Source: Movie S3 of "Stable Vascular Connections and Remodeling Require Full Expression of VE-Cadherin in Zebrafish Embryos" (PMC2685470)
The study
VE-cadherin is an adhesion protein of the junctions between endothelial cells. The authors inject zebrafish embryos at the 1- to 4-cell stage with different doses of splice-blocking morpholinos against the VE-cadherin gene, so as to lower its expression to different degrees, and examine the developing blood vessels, heart and circulation.

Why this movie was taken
It belongs to a set of live recordings at 30 hours postfertilization comparing control embryos with embryos given low or high morpholino doses. This one shows a low-dose embryo; the exact dose and which of the two morpholinos was used are not stated for this movie. It is a single transmitted-light view with no fluorescent marker, taken with a colour video camera on a stereomicroscope. The embryo is anaesthetised and mounted in methylcellulose. Lateral view, anterior to the left; the frame covers the head, including the eye, the yolk and the front of the trunk. Frame interval and scale are not given.

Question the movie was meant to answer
With a low dose of the morpholino, what do the heartbeat and the movement of blood cells look like at this stage?

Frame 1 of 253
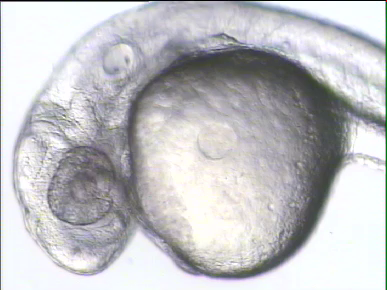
This is a zebrafish embryo at 30 hours, when a simple heart tube, lying between the head and the front of the yolk, should already be driving blood. In normal embryos at this age, contraction passes from the venous to the arterial end. Blood leaves through the first aortic arches into the dorsal aorta, returns by the cardinal veins, and spreads over the yolk in the broad common cardinal veins before re-entering the heart. VE-cadherin joins endothelial cells, including the endocardium lining the heart, so lowering it could leave vessels leaky, poorly connected or without a continuous lumen. Myocardial cells rely mainly on other cadherins, so the heart might beat even where blood fails to circulate; a partial knockdown tests how much VE-cadherin the circuit needs.

The embryo has built its general body plan: the eye has a lens, the ear vesicle holds two otoliths, and the trunk is continuous above an intact yolk. The pericardial region is narrow, with no obvious fluid swelling, and no large pool of blood stands out. Small rounded bodies on the rear flank of the yolk may be blood cells or yolk-surface granules. One still frame cannot show whether the heart beats or blood moves; displacement in later frames must decide that.

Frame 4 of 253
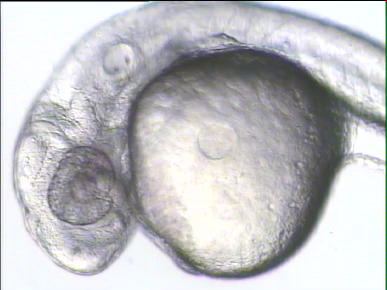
Blood is already moving in the head. At the front rim of the eye a blood cell slides up along the eye's edge by roughly a seventh of the eye's diameter in two frames, while the eye itself stays in place. It is a single speck barely above the flicker, so this short step makes flow likely rather than certain. A cell travelling in that vessel would need an open endothelial channel, probably one of the veins that drain the front of the head.

The heart itself shows no clear beat yet: the tissue between the eye and the front of the yolk changes hardly more than the flicker. At this age a zebrafish heart usually takes around half a second per beat, so at video rate, which is a guess, these frames would cover only a small part of one cycle.

The larger rounded bodies on the rear flank of the yolk keep their places, which favours fixed yolk-surface granules or stationary cells over blood cells in a stream.

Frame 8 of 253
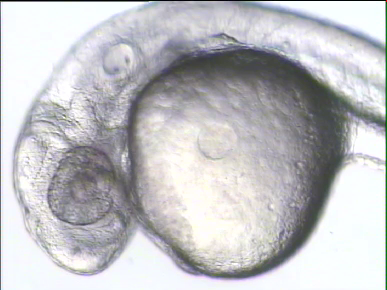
The heart tube is probably changing shape, although this interval does not hold a complete beat. In the narrow space between the eye and the front of the yolk, the small bright gap becomes more compact and sharply outlined toward frames 7 and 8, while the eye, otoliths and yolk edge stay in place. A heart wall moving as the tube fills or contracts would do this, but only a repeated change at the same place would establish a heartbeat.

Blood flow is now easier to accept. The cell at the front rim of the eye continues up and over the eye through frames 6 to 8, and a second cell follows it along the same line, so at least one head vessel has a continuous lumen here and carries cells one at a time. Their direction, backward from the front of the eye, suits venous drainage. The larger bodies on the rear flank of the yolk stay where they were and are not part of this stream.

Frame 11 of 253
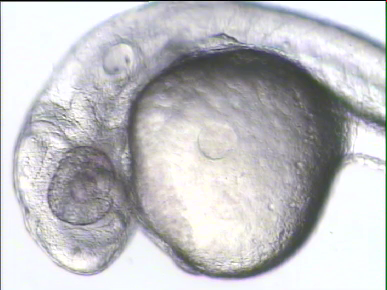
The heart is probably ejecting blood now. The bright gap between the back of the eye and the front of the yolk, clear and elongated in frames 8 and 9, becomes dimmer and breaks into smaller patches by frames 10 and 11, while the eye and yolk edge stay in place. Over the same frames a blood cell in the vessel that leads dorsally from the heart, probably an aortic arch, shifts away from the heart. Loosening of the gap therefore probably accompanies ejection, although one push is thin evidence and a rhythm still needs the sharp gap to return.

Blood also keeps draining from the head: the two cells passing along the front and top of the eye move on, at a few frames' separation, without leaving their line. Cells moving both out of the heart and back from the head suggest that some of the endothelial circuit is open at this low dose. The larger bodies on the yolk's rear flank remain fixed.

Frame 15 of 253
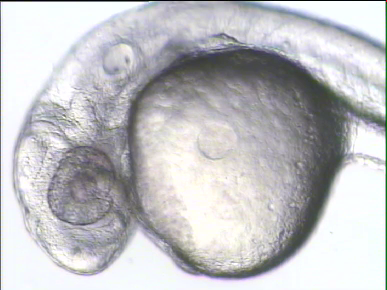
The heart tube runs on through the same half of its cycle rather than returning. The bright gap between the eye and the yolk, patchy in frames 11 and 12, becomes a fainter, narrower strip in frames 13 to 15, the state furthest from its sharp form in frames 8 and 9. In the probable aortic arch the cell pushed outward after frame 9 stops by about frame 13 and begins to slip back. Ejection has therefore probably ended, and with no mature valves yet some backflow is expected; before valves develop, zebrafish hearts show considerable reversing flow (PMC2773122).

The head vein carries its cells steadily instead: the leading one has now covered roughly two thirds of an eye diameter since frame 1, over the top of the eye toward the ear. Blood pulses in the artery near the heart but is smoothed in the returning vein, as in a working circuit. The pericardial region has not visibly swollen, and the rear-flank yolk bodies stay fixed.

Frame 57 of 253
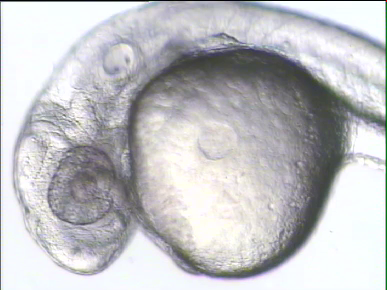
The heart is now shown to beat rhythmically, and blood circulates. Between frames 43 and 57 the bright gap beside the heart becomes compact and sharp around frame 50, breaks into patches by frames 53 to 55 and begins to form a strip again. Sharp phases recur at frames 22, 36 and 50, one beat in about 14 frames. At ordinary video rate that would be roughly half a second, plausible for this age, but the frame rate is not given. The myocardium is therefore contracting regularly despite the low dose.

Blood cells complete the picture. In the trunk two cells travel tailward along the upper vessel, the dorsal aorta, while others come headward in the vein just beneath it. Further cells file over the eye toward the ear, and a few slide slowly down the yolk flank in the common cardinal vein toward the heart. The outflow and return paths are therefore both open, though cells are few enough to follow singly. The rear-flank bodies remain fixed, and no pericardial swelling has appeared.

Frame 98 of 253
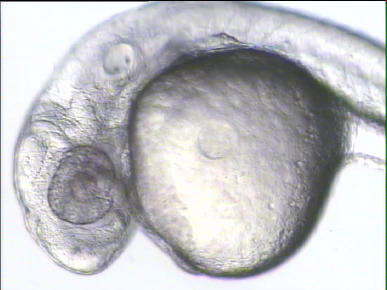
The heart keeps its rhythm, and circulation continues at the same sparse level. Between frames 84 and 98 the gap beside the heart becomes most compact and sharp around frame 91, breaks up near frame 96 and is a faint strip again by frame 98. The sharp phases at frames 50, 63, 77 and 91 come one every 13 or 14 frames, with no skipped beat, so the pacemaking cells are probably setting a steady rate that the myocardium follows.

Each beat sends few cells round the circuit. In the trunk one clear cell runs tailward in the dorsal aorta between about frames 72 and 93, with another starting behind it, and a single cell can be followed headward in the vein below. In the head, several cells slow just above the eye, then speed up toward the ear. The vessels hold this flow without an obvious leak: no blood pool or pericardial swelling has developed, though a brief recording could miss slow fluid build-up.

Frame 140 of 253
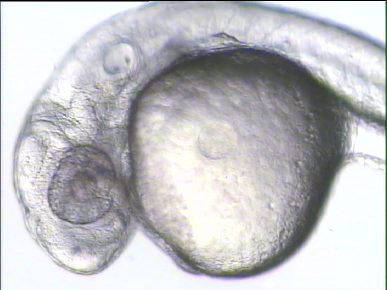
The heart is still beating at about the same rate, and blood still reaches both head and trunk. The gap beside the heart becomes compact and sharp around frame 132, breaks into patches by frame 135 and is a faint strip again by frames 137 to 140, three beats after the sharp phase at frame 91. The sharpening is the quicker half of the cycle, about six frames or less, and the loosening takes about eight, so wall movement is asymmetric.

Cells in the probable aortic arch mark what the pump does: they surge away from the heart just after each sharp phase, as after frames 105, 119 and 132, then pause and slip slightly back before the next. The net step is outward, so the tube ejects effectively despite some reflux. Several cells enter the head vein at the front of the eye, a last cell leaves down the aorta by about frame 108, and one comes headward in the trunk vein. The pericardial region is still narrow. Partial loss of VE-cadherin has therefore stopped neither the beat nor the flow here.

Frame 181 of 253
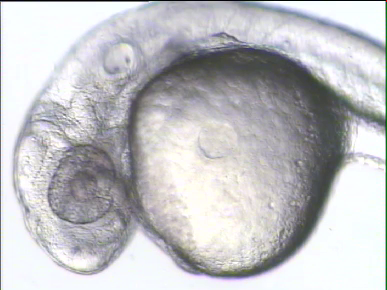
The heart continues its steady beat, and the head still drains. The gap beside the heart runs through the same order: a faint strip near frame 169, compact and sharp at frames 172 to 174, patchy by frame 176 and a strip again by frames 179 to 181. About twelve beats, averaging just under 14 frames each, have passed since frame 8, without a skipped one. Pacemaker firing is therefore probably regular, as expected if heart muscle cells rely mainly on other cadherins.

Flow is uneven from beat to beat because the cells are few. A group of several cells bunches above the eye, then speeds away toward the ear by about frame 178. On the yolk flank one cell creeps ventrally toward the heart through most of this interval, a slow drift that suits the broad, thin sheet of the common cardinal vein. The trunk carries little: a single cell stands out in the vein and only a faint trace in the aorta. The rear-flank bodies remain fixed, and the pericardial region stays narrow.

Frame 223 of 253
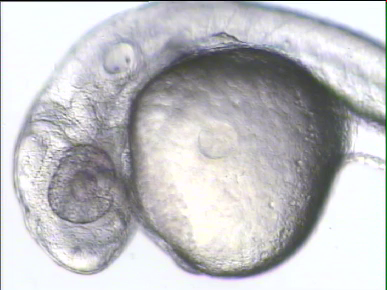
The heart is still beating at an unchanged pace, and neither its wall nor the tissue around it has altered lastingly since frame 181. The gap beside it is sharp around frames 213 to 216, breaks into patches by frames 218 to 219 and is a faint strip again by frames 221 to 223. Sharp phases near frames 188, 201 and 216 add three beats, making about fifteen since frame 8 at just under 14 frames each. With no lasting slowing and no skipped beat, pacemaker cells are probably still driving the myocardium normally. If filmed at 25 to 30 frames per second, which is a guess, the rate would be roughly 110 to 130 beats per minute, plausible at this age.

Circulation persists but remains sparse. A string of cells leaves the region above the eye for the ear, and a new cell enters at the front of the eye after about frame 202, while the trunk vessels show only faint, isolated passages. Cells in the probable aortic arch still step outward after the sharp phases. The pericardial region stays narrow and no blood pool has formed.

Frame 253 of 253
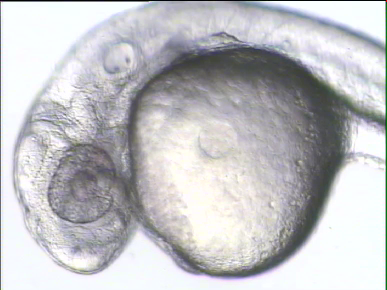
The heart keeps its steady beat to the end of the recording. The gap beside it becomes compact and sharp around frames 241 to 244, breaks into patches by frames 246 to 248 and is a faint strip again by frames 249 to 253. Two more beats fit since the last sharp phase, making about seventeen since frame 8 at just under 14 frames each. Pacemaker activity is therefore probably regular, though movement at one place cannot show contraction travelling along the tube.

Blood is still circulating as the movie ends. Two or three cells come headward in the trunk vein, new cells enter the head vein at the front of the eye, and a cell in the probable aortic arch steps outward after frame 229. At this low dose the heart beats rhythmically and the circuit through head, trunk and yolk is open, without pericardial swelling or a visible blood pool. What stands out is how few cells are moving. Fewer cells released, cells held elsewhere or reduced flow could all explain that, and this view does not separate them.

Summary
The myocardium contracts rhythmically and drives blood through an endothelium-lined circuit that is open but sparsely filled. VE-cadherin joins the cells of that lining, so a partial knockdown could spare the beat while weakening the vessels; here neither beat nor flow is lost. A bright gap beside the heart, between eye and yolk, sharpens near frame 9 and seventeen times more, up to frame 243, at a mean of 13.8 frames per beat with no skipped beat. The rhythm is strong at the heart and absent from trunk muscle, background and rear yolk, so neither whole-body movement nor the video compression, which refreshes every 24 frames, explains it. Blood cells surge outward in the probable aortic arch just after each sharp phase and slip back a little before the next. They travel tailward in the dorsal aorta, headward in the trunk vein, backward over the eye toward the ear in a head vein, and slowly down the yolk flank toward the heart. The eye rises only about 2% of its diameter over the recording. No pericardial swelling or blood pool develops by frame 253.

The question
With a low dose, the heart beats regularly and blood circulates through head, trunk and yolk, but few blood cells are moving. Along the head vein an average point is passed by about 7 detectable cells, against about 13 in the control recording; in the trunk vein the counts are about 3 and 16, and on the yolk flank about 3 and 7. These are single embryos with different optics, so the reduction is likely but its size is rough. The same measure finds essentially no cells in the head of the severe embryo, whose heart still beats, so failed circulation can coexist with a working myocardium. The beat takes 13.8 frames here, 15.1 in the control and 12.6 in the severe embryo, which gives no sign of slowing at equal frame rates. The chamber wall is not resolved, so stroke volume and conduction cannot be judged. The single line sampled across trunk and upper yolk looks flat because cells crossing it are few and faint; it does not argue against flow.

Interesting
Why few cells circulate is open. In another VE-cadherin knockdown, red cell mass was unchanged although 60 to 88% of embryos failed to start circulation by 32 hours (PMC2808391), so cells held outside the stream seem likelier than cells never made. My confidence is moderate. A gata1 reporter with an endothelial reporter would show where the missing cells are.

At the fissure of the eye, small specks shuttle back and forth with every heartbeat without clearly passing through. They may be blood cells in a newly forming hyaloid vessel, or tissue tugged by the neighbouring heart. An endothelial reporter filmed at high speed would decide.

The eye shows little dark pigment, but the control and severe embryos are equally pale, so this does not point to a delay caused by the morpholino. Shared conditions, such as a pigment inhibitor or a shared early stage, are more likely.

A round, disc-like body stays on the yolk flank throughout, and no matching disc stands out in the control. It may be a yolk inclusion or a droplet left by injection; its identity is uncertain. The small fixed bodies on the rear yolk flank are probably yolk-surface granules, since similar ones line the control yolk.

